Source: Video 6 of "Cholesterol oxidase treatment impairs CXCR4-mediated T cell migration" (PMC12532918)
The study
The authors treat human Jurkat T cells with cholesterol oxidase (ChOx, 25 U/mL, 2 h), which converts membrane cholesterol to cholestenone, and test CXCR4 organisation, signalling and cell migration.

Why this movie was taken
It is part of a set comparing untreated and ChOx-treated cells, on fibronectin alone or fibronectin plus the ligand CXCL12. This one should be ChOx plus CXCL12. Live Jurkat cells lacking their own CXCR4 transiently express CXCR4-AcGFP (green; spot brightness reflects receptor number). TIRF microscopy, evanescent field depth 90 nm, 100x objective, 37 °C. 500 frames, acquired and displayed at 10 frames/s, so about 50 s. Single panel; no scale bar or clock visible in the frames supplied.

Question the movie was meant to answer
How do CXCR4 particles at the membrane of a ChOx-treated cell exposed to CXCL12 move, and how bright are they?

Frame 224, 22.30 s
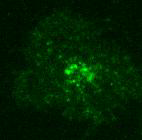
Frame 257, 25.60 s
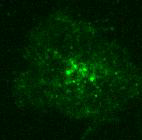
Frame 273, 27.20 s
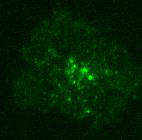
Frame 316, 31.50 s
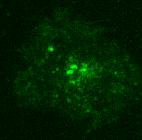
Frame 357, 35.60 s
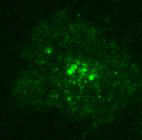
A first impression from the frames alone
A receptor carrier runs outward and joins an older structure, which then becomes much brighter. Seen: a spot leaves a lasting site at 25.0 s, covers several spot-widths in about a second, settles beside the outlying dot, and by 27.6-31.5 s a single compact bright patch remains. No outward spread of signal follows. Inference: microtubule transport followed by docking or fusion between internal compartments. This is the only clear directed run in the movie, and it suggests that the peripheral receptor store is fed from the centre. Brightening could also come from the patch settling closer to the glass.

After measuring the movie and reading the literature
A receptor spot runs and joins another
In one T cell, once, a bright spot of the receptor CXCR4 slid in a nearly straight line for about one and a half seconds to an older, dimmer spot, and one lasting bright patch remained there, as ordinary movement of internal membrane carriers could produce.

What cannot be tested comes first: the movie has one colour and one TIRF depth, with no compartment marker and no microtubule drug. Whether the objects are internal membrane, ride microtubules or fuse is inference. The count is one event in one cell.

T cells keep part of their receptors on internal membranes, and TIRF can show those lying close to the glass. Here a spot between the central group and an outlying dot brightens in place from about frame 245. Near frame 251 it sets off, and by frame 264 it is beside the dot. It covers 8.9 px with 0.24 px scatter across its path. Random walks with the same step size were this straight in 0 of 200,000 trials. My automatic search returned no other run in this movie, at one threshold. Speed is about 0.5-1 um/s, depending on an unstated pixel size. A faint spot occupied the starting site before and after, and no track joins it to the central group. That it is fed from the centre is therefore not shown.

While both are resolved, the carrier is on average 3.8 times brighter than the dot, and together they give 2680 +/- 90 units. At contact the signal does not rise: it falls and spreads into a dim arc (271-276). The patch that follows holds 2800-3180 units, close to the sum, then 2130 at 306-310, and only then 3500-4360 at 316-345. That largest rise has no visible arrival and no matching rise in the background. Central spots vary as much without any run, so a depth change is enough. The dot was already brightening before contact. Shape does not help: single control spots favour a two-object fit as strongly as the patch does. Docking, fusion and departure with replacement remain open.

Among three sister movies, joining appears in none. One, untreated with CXCL12 by file order, shows a spot that moves 7.5 px, stops and stays bright. The two fibronectin-only movies are too crowded to judge.

The paper's Fig. 6 panels, served under the Fig5 file name, pool mobility, diffusion, brightness and cluster size; I found no text, caption or supplement passage on runs or carriers. Marked endosome runs (PMC3167862) and receptor vesicles in Jurkat TIRF (PMC6763463) are well known. What is left is a single unmarked CXCR4 example, useful mainly as a caution that a bright particle in this assay may be an internal carrier.

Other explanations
1. Docking or overlap without fusion, later brightening from approach to the glass (about 50%). For: late rise without an arrival; central spots vary two- to three-fold without any run. Two-Gaussian fits do not help decide: control spots favour two Gaussians just as strongly (median AIC gain 75-97 in controls and the lone dot, 75 in the patch), so I withdraw that as evidence for two objects.
2. Carrier dims and leaves at 271-276 while the old dot brightens by itself (15%). For: the signal drops by about half in one frame at 271, and the dot was already rising. Against: the patch moves over from the carrier's side in 276-281.
3. Diffusing surface cluster (5%). For: on distance alone, at 65 nm/px and D 0.019 um2/s, 5% of walks go this far, and single tracks up to about 0.3 um2/s are plotted in the paper. Against: straightness.
4. Membrane fold or contact change (10%). For: dim arc, and a simultaneous change at the central group's edge near frame 255. Against: compact spot, steady background.
5. Unrelated blinking (under 5%): position is continuous over 16 frames. Drift, saturation, compression (under 2%).

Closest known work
Nearest opened: PMC3167862, GFP-Rab5 endosomes tracked in HeLa and RPE cells, with microtubule-dependent runs (scored at 0.17 um/s or more, long ones at 1-2 um/s), some outward. Same: straight runs at this speed. Differs: endosome marker, drug and motor tests, no CXCR4. Left as new here: one unmarked CXCR4 example in a Jurkat cell ending at an older spot.
PMC6763463 (opened): TCRzeta-GFP vesicles in Jurkat TIRF, fusing with the plasma membrane through Rab11. Same: cells and imaging. Differs: receptor and endpoint.
PMC9315926 and PMC11383527 (opened at passages): same group's CXCR4 SPT-TIRF; those passages report diffusion and cluster size, no carriers.
Abstracts only: PMC7916135 (LAT vesicle transport in T cells), PMC9359993 (kiss-and-run of Rab5 vesicles with sorting endosomes).

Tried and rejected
Blinking, drift, saturation and repeated frames as causes. Origin in the central group: no track in kymographs. Two-Gaussian preference as a sign of two docked objects: control spots show it too, withdrawn. "Much brighter because of fusion": early signal is a sum, later rise has no arrival. Run counts as a treatment comparison: detector unreliable in the crowded movies.

